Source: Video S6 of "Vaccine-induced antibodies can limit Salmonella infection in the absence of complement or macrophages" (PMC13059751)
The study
The authors vaccinate mice with outer membrane vesicles (OMVs) from Salmonella Typhimurium (STm), challenge them with live STm, and test how antibodies, complement and phagocytic cells take part in control of the infection. They use intravital microscopy to look at bacteria and leukocytes in the spleen and liver of living, anaesthetised mice.

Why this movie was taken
It covers a time point between the first minutes of infection and 24 h. It shows the exposed liver of a mouse immunized with OMVs and, 14 days later, infected intraperitoneally with about 10^6 CFU of GFP-expressing STm for 6 h. Video S5 is the non-immunized counterpart. Red = Ly6G (neutrophils), blue = F4/80 (macrophages), both labelled with injected antibodies; green = GFP-STm. The paper does not say what the diffuse green background is. Single panel, 93 frames; the printed clock runs from 0 to 11 min 37.5 s (about 7.6 s per frame on average) and counts recording time, not time since infection. Scale bar 74.3 µm.

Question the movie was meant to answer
6 h after infection of an immunized mouse, where are the bacteria in the liver relative to the F4/80 and Ly6G labelled cells, and do bacteria and cells move or stay in place?

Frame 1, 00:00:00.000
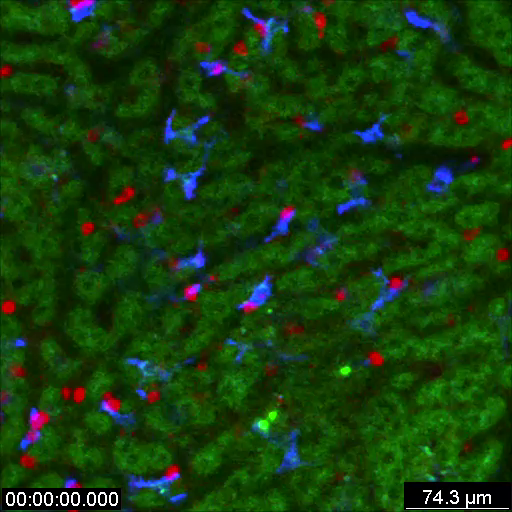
This is the liver's blood-filtering system. Plates of hepatocytes, probably the source of the diffuse background through autofluorescence, as in other intravital liver imaging [PMC4389265], are separated by dark channels that fit sinusoids. F4/80 marks macrophages whose branched bodies lie along these channels, as expected of Kupffer cells, the resident phagocytes that pull bacteria from slow-flowing blood. Ly6G marks neutrophils, which are recruited to infected liver and can crawl along the sinusoid wall or stop there. In a mouse immunized with OMVs, antibody and complement on the bacterial surface could help phagocytes capture *Salmonella*. The recording asks where bacteria sit 6 h after infection, and whether they and the leukocytes move.

At this point neutrophils are scattered throughout the tissue, mostly compact and rounded, and many touch or overlap F4/80 cells; a single optical view cannot separate contact from stacking or uptake. GFP-STm is sparse. Two adjacent bright foci lie against a weakly F4/80-labelled cell. A third sits about 24 µm from the nearest neutrophil; a small, weak F4/80 patch lies between the two, roughly 15 µm from the bacteria and not touching them. These foci are several micrometres wide, larger than one bacterium, so they are probably clusters, perhaps inside phagocytes, although glare could enlarge them. A few fainter specks may be single bacteria or autofluorescence. Movement cannot yet be judged.

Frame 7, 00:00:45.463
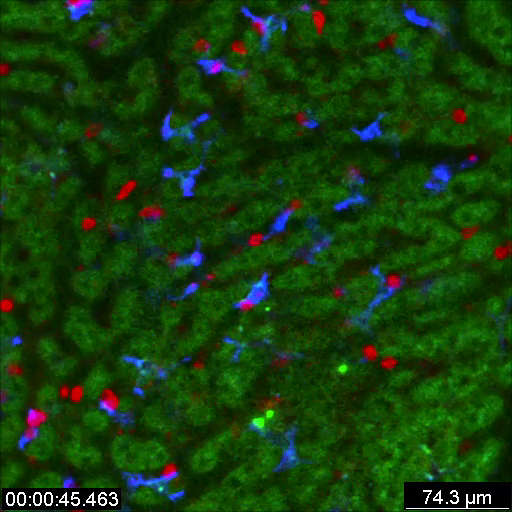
Neutrophils are the mobile part of this system, while the Kupffer cells and *Salmonella* stay in place. The isolated focus keeps its distance to nearby macrophages apart from a small drift shared by the whole tissue, and the paired foci stay together but turn slightly about each other, by about 7°. That fits bacteria held in or on anchored cells that can still shift locally, rather than carried by blood.

Beside the isolated focus, one neutrophil profile suddenly grows by more than half at 00:22 and by the end resolves into two cells about 14 µm apart. Mature neutrophils do not divide, so a second cell probably arrived, either delivered by flow and stopped against the first or crawling up from another depth. Neither reaches the bacteria. Weak Ly6G signal spreads next to the paired foci, possibly a neutrophil partly out of focus.

Elsewhere, a neutrophil overlapping an F4/80 cell stays for about 30 s, shifts along it and is then gone, so that overlap was not stable uptake. At almost the same moment another appears at the tip of a nearby macrophage. If it is the same cell, it covered roughly 50 µm in under 8 s, too fast for crawling and more like release into flow, but its identity is uncertain.

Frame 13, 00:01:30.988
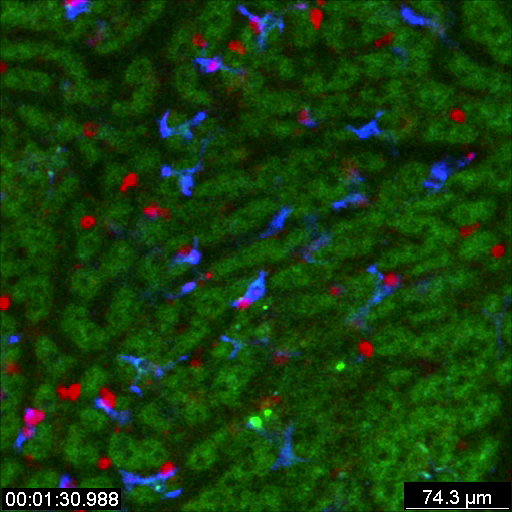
Neutrophils here behave in two ways: some hold on and slowly change shape, while others leave within one sampling step. Right after the previous frame, the neutrophil at the lower tip of a central macrophage and one of the pair near the isolated focus both vanish. Such losses in under 8 s fit detachment into flow better than crawling, though a move out of focus is possible. Late in the interval, what is probably one neutrophil crosses the tissue near the lower-left macrophages in jumps of roughly 25 to 35 µm, about 3 to 5 µm per second. That is well above usual crawling and suggests slow or intermittent transport along a sinusoid. It need not be selectin rolling: in other work neutrophils adhere in liver sinusoids without a rolling step [PMC4330908].

Slower neutrophils stretch, round up or touch a neighbour, and one shifts several micrometres onto a Kupffer cell body. The isolated bacterial focus shares only the tissue drift; the paired foci ease about 1 µm farther apart, and the dimmer one fades slightly, probably a small focus or position change. The departing neutrophil had not reached the isolated focus, so the bacteria are stably held without visible new neutrophil capture.

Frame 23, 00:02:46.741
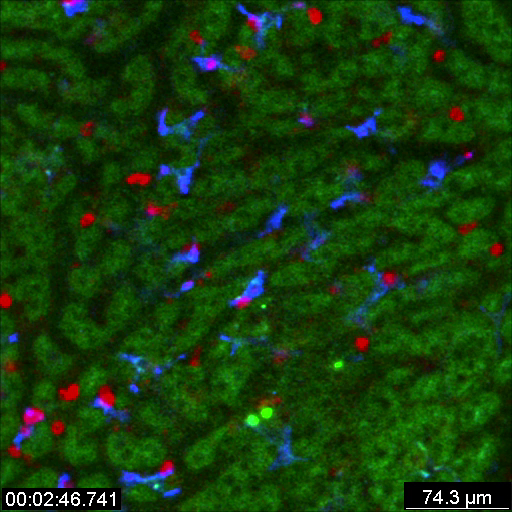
Neutrophils near the macrophages are mostly crawling or holding on, while others pass through quickly. One beside a branched Kupffer cell goes from oblique to lengthwise and advances about 8 µm toward it over 76 s, after allowing for tissue drift. That is roughly 6 µm per minute, a pace typical of adhesive crawling, unlike the transport suggested earlier. Meanwhile the fast neutrophil near the lower-left macrophages has left its site within about 15 s. Others later appear around there and one more arrives near the upper right, so flow probably keeps delivering cells.

The second of the paired bacterial foci brightens and more than doubles its area, and now rivals its partner. Division is too slow to explain this; the bacteria or their host cell more likely moved into focus. The pair also turns about 8° while staying some 11 µm apart, beyond any tissue drift, so the bacteria or the cell holding them are shifting locally. Both stay beside the weak F4/80 signal and diffuse Ly6G signal. The neutrophil near the isolated focus shifts slightly yet remains about 23 µm away, showing no approach.

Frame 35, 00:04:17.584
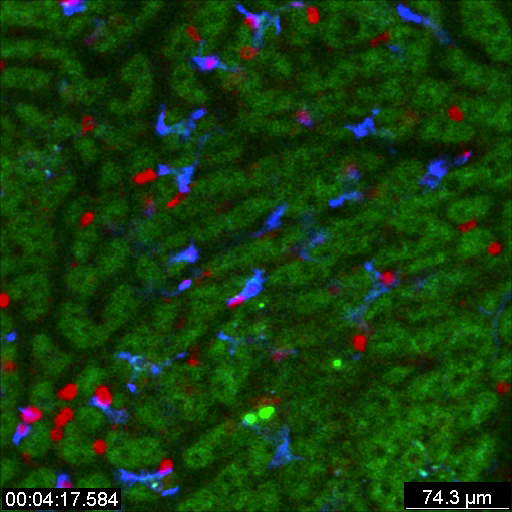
Neutrophils are now gathering in a small cluster between the lower-left macrophages. At the start of the interval two touching cells and one newcomer lie there; by the end two more have arrived, and the group reads as three closely spaced profiles, probably five cells in all. They line up along what is probably one sinusoid: newcomers jump in between samples, stop, press together and shuffle by a few micrometres, while other neutrophils just below them come and go. The cluster forms about 135 µm from the paired bacteria, so it does not reflect visible bacterial contact; activated endothelium or bacteria outside this plane might explain it.

Adhesive crawling continues at the branched Kupffer cell. The neutrophil advancing earlier gains roughly 6 µm and now meets its left arm, while another leaves a fainter neighbour, reaching a thin process to the lower tip and pulling its body about 13 µm after it in under a minute. Two more central Kupffer cells carry Ly6G signal only briefly, again arguing against stable uptake.

No neutrophil closes on the isolated bacterial focus, which stays put. The paired foci turn by another 8° or so and one lengthens sideways, probably bacteria shifting within their host cell or coming into focus.

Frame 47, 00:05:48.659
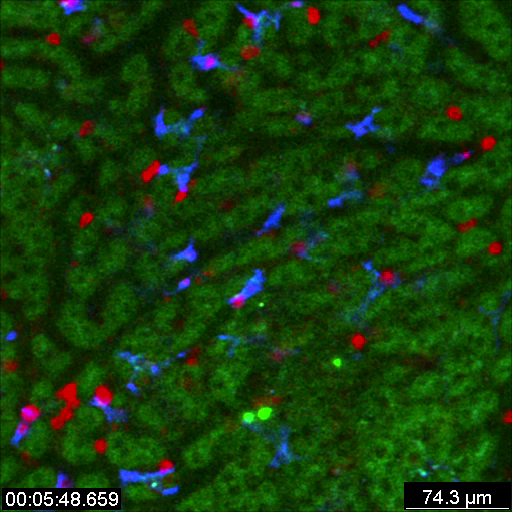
Neutrophils in the lower-left cluster are now joining up rather than gaining members. The same three profiles form a continuous column by the end: the middle one first stretches up to the upper one, then the lowest closes about 7 µm within the last 15 s. This looks like active crawling or elongation, perhaps guided by signals from neighbouring neutrophils; the cells could also overlap in depth, and no GFP-STm focus lies among them.

Elsewhere, delivery and arrest appear in sequence. A neutrophil shows in the broad vascular channel at the upper right at 05:18, and in the next sample, under 8 s later, what is probably the same cell lies about 70 µm farther along, near a Kupffer cell. That is at least 9 µm/s. It then moves only about 4 µm in 23 s, fitting flow-driven transport ending in adhesion.

At the branched Kupffer cell, both neutrophils reorient against its arm and tip, keeping contact. The isolated bacterial focus stays anchored and its neighbour makes no approach, while the paired foci go on turning slowly, by about 6°. None of the neutrophil movement visibly targets these bacteria.

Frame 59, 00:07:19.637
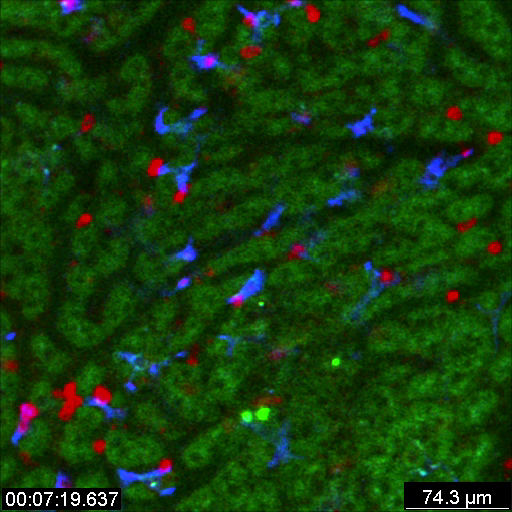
The neutrophil nearest the isolated *Salmonella* focus has now left without touching it, which supports the view that these bacteria are not holding neutrophils close by. It keeps its place for about 40 s, edging slightly away, then is gone at 06:34. In that same sample a neutrophil appears about 70 µm away, toward the right-hand side of the tissue. If it is the same cell, it moved at 9 µm/s or more, which fits detachment, transport along a sinusoid and re-arrest; a separate arrival is also possible. The settled cell then advances only about 5 µm in 45 s, a crawling pace. Another neutrophil appears roughly 40 µm from the focus in a single sample, so it only passes by.

In the lower-left cluster, the lowest neutrophil pulls in under its neighbours and a small Ly6G-positive extension appears beside the top, a protrusion or a further cell. At the branched Kupffer cell, the left neutrophil rounds up against the arm, still in contact.

The isolated focus and the small speck near the central macrophage remain anchored; the paired foci turn by about 5° more without separating.

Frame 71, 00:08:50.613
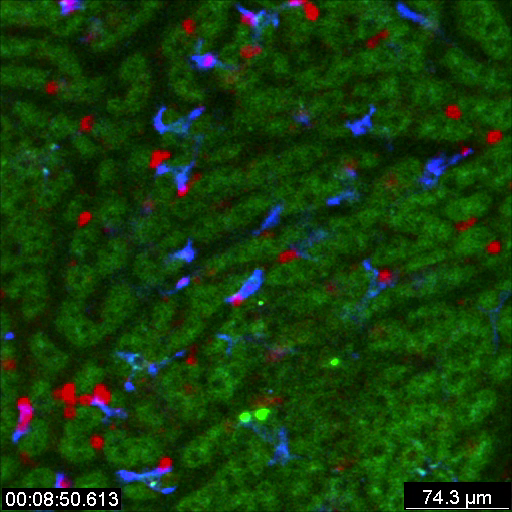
Neutrophils are still crawling over and around fixed Kupffer cells, while the *Salmonella* foci stay anchored apart from the shared tissue drift. At the branched Kupffer cell, the left neutrophil stretches and climbs about 6 µm along its arm, and the one at the lower tip extends a thin process beside it, so both contacts last while the cells keep remodelling. A central neutrophil slides out from weak F4/80 signal by about 6 µm over a minute, an adhesive pace that again argues against its having been engulfed.

The neutrophil that settled toward the right did not stay: after 07:27 it jumps about 20 µm in each of two successive samples, nearly 3 µm/s, reaches the edge of the view and is gone by 07:50. Its arrest was temporary, and it was probably carried off along a sinusoid. Another appears in the upper-left tissue by 08:35, shifts about 12 µm in the next 8 s and then holds, a short transport step followed by a pause.

In the lower-left cluster, the column loosens as its middle neutrophil reaches sideways, until Ly6G signal bridges to the neutrophil on the adjacent Kupffer cell. No neutrophil visibly approaches the isolated bacteria.

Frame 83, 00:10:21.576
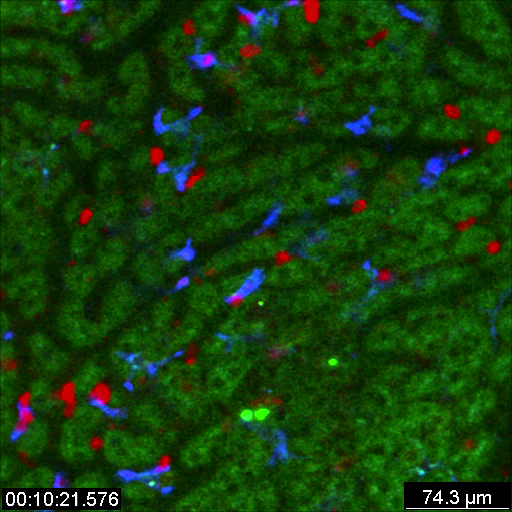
Neutrophils are now crawling past Kupffer cells by extending a process and pulling the body after it. At the lower tip of the branched Kupffer cell, the thin process seen earlier thickens until the whole neutrophil lies beside the arm. Its body advances about 11 µm in 91 s, around 7 µm/min, which fits adhesive, actin-driven crawling. The left neutrophil instead pulls in and rounds up, still touching its arm.

In the lower-left cluster, the sideways bridge parts from the column by 09:06, and its Ly6G signal draws in against the neutrophil on the adjacent Kupffer cell. The column has lost roughly one cell's worth of signal area and that neighbour has grown, so one neutrophil probably crawled across and joined it.

At an upper Kupffer cell, Ly6G signal bulges from one side at 09:36, separates as a small cell by 10:06 and is gone by 10:21, while other Ly6G signal remains over the macrophage. That looks like a neutrophil sliding off and then leaving the plane or entering flow. The recent arrival in the upper-left tissue is gone by 09:05, and another neutrophil appears beside a central-right Kupffer cell in the last sample.

The isolated *Salmonella* focus stays anchored; the paired foci turn again, by about 6°. No new neutrophil contact is seen.

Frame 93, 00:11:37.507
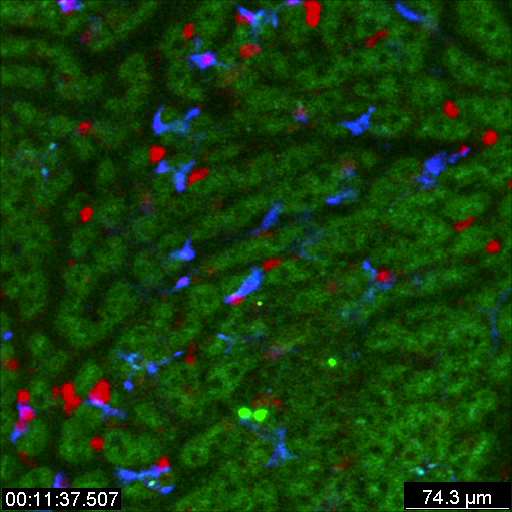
Neutrophils keep patrolling fixed Kupffer cells, and no *Salmonella* focus leaves its site by the end of the recording. A central neutrophil stretches along what is probably a sinusoid and crawls about 10 µm in 76 s, ending at the near tip of an elongated Kupffer cell. Others only pass: the recent arrival beside the central-right Kupffer cell is gone by 10:36, and another shows near a more rightward one at 11:14 but not at 11:22, fitting brief tethering or flow. Both neutrophils at the branched Kupffer cell stay in contact, and the lower-left column widens toward its neighbour again.

The paired bacteria remain beside weak F4/80 and diffuse Ly6G signal but turn by about 11°, more than half of it within the first 15 s, as one focus shifts past the other. Something in or around their host probably moved, since nearby tissue does not turn with them. A small speck still overlaps a lower Kupffer cell. The isolated focus touches no labelled cell, only a small weak F4/80 patch lying about 15 µm away, so its holder may be unlabelled or out of plane. Confinement fits capture, perhaps antibody- and complement-assisted, but shows neither uptake nor killing.

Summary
In the liver's sinusoids, resident Kupffer cells act as fixed filters while neutrophils move around them. Throughout the recording, F4/80-labelled bodies keep their places apart from shared tissue drift. Neutrophils show three behaviours. Some stay attached to Kupffer cells. Others crawl in bursts: at the branched Kupffer cell one slows from about 6 µm/min after 01:31 to near rest by the end, while another crosses to the lower tip and later passes it at about 7 µm/min. Others jump tens of micrometres between samples, at roughly 3 to 9 µm/s if each is one cell, which fits transport in flow; the neutrophil nearest the isolated *Salmonella* focus was gone by 06:34.

A lower-left site held two neutrophils at the start and probably five by 04:17, packed into a column by 05:48. Between about 07:30 and 09:06 one of these cells appears to crawl across to the neutrophil on the adjacent Kupffer cell. The few GFP-STm foci persist for the whole 11.6 min. The isolated one stays within about 2 µm once drift is removed, whereas the paired foci slowly turn about each other. Antibody and complement may have aided capture, but neither is visible here.

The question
The movie answers this partly. Two bright foci lie beside weak F4/80 and diffuse Ly6G signal throughout. A third touches no labelled cell: a small weak F4/80 patch stays about 15 µm away, and its nearest neutrophil stayed about 23 µm away, then left. One small speck sits near a central Kupffer cell and another overlaps a lower one, though autofluorescence is possible. None of the bacteria is seen travelling; only the pair rearranges locally, by about 5 to 6 µm per focus. Kupffer cells stay in place, whereas neutrophils are mixed, some stationary and some mobile. The non-immunized counterpart (Video S5) shows about 60 neutrophil profiles against about 22 here, and two of its three bright foci lie directly on strongly F4/80-labelled cells. With one field of each and few foci, that is a contrast and not a measured effect of immunization. Uptake and killing remain unresolved.

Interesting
1. At least six neutrophil–Kupffer overlaps persist in every frame without an evident bright GFP focus, unlike the brief contacts. They could be stable adhesion, residual capture sites or neutrophil clearance. Video S5 has more of them, but a similar share of its Ly6G area, about 22%, overlaps F4/80, so they are not special to the immunized liver. Persistence is clear; its meaning is not. Three-dimensional imaging with membrane, phagosome and cell-death markers would separate these.

2. The paired bacterial foci turn by roughly 50° while staying 9 to 12 µm apart, mostly gradually, with a quicker step near 10:30. They may sit in a host cell that is changing shape, or in two neighbouring phagocytes. The rearrangement is clear but not its cause, and depth shifts could contribute. Faster z-stacks with host membrane labelling would test it.

3. Neutrophils gather at the lower left without visible bacteria. Activated endothelium, neutrophil-to-neutrophil signalling, a narrowed sinusoid or hidden bacteria could hold them; in other work activated Kupffer cells also promote neutrophil adhesion through ICAM-1 [PMC13722319]. The gathering is clear, though overlap makes cell counts uncertain. Deeper imaging, a flow tracer, and blocking adhesion molecules or the leukotriene B4 receptor would help.

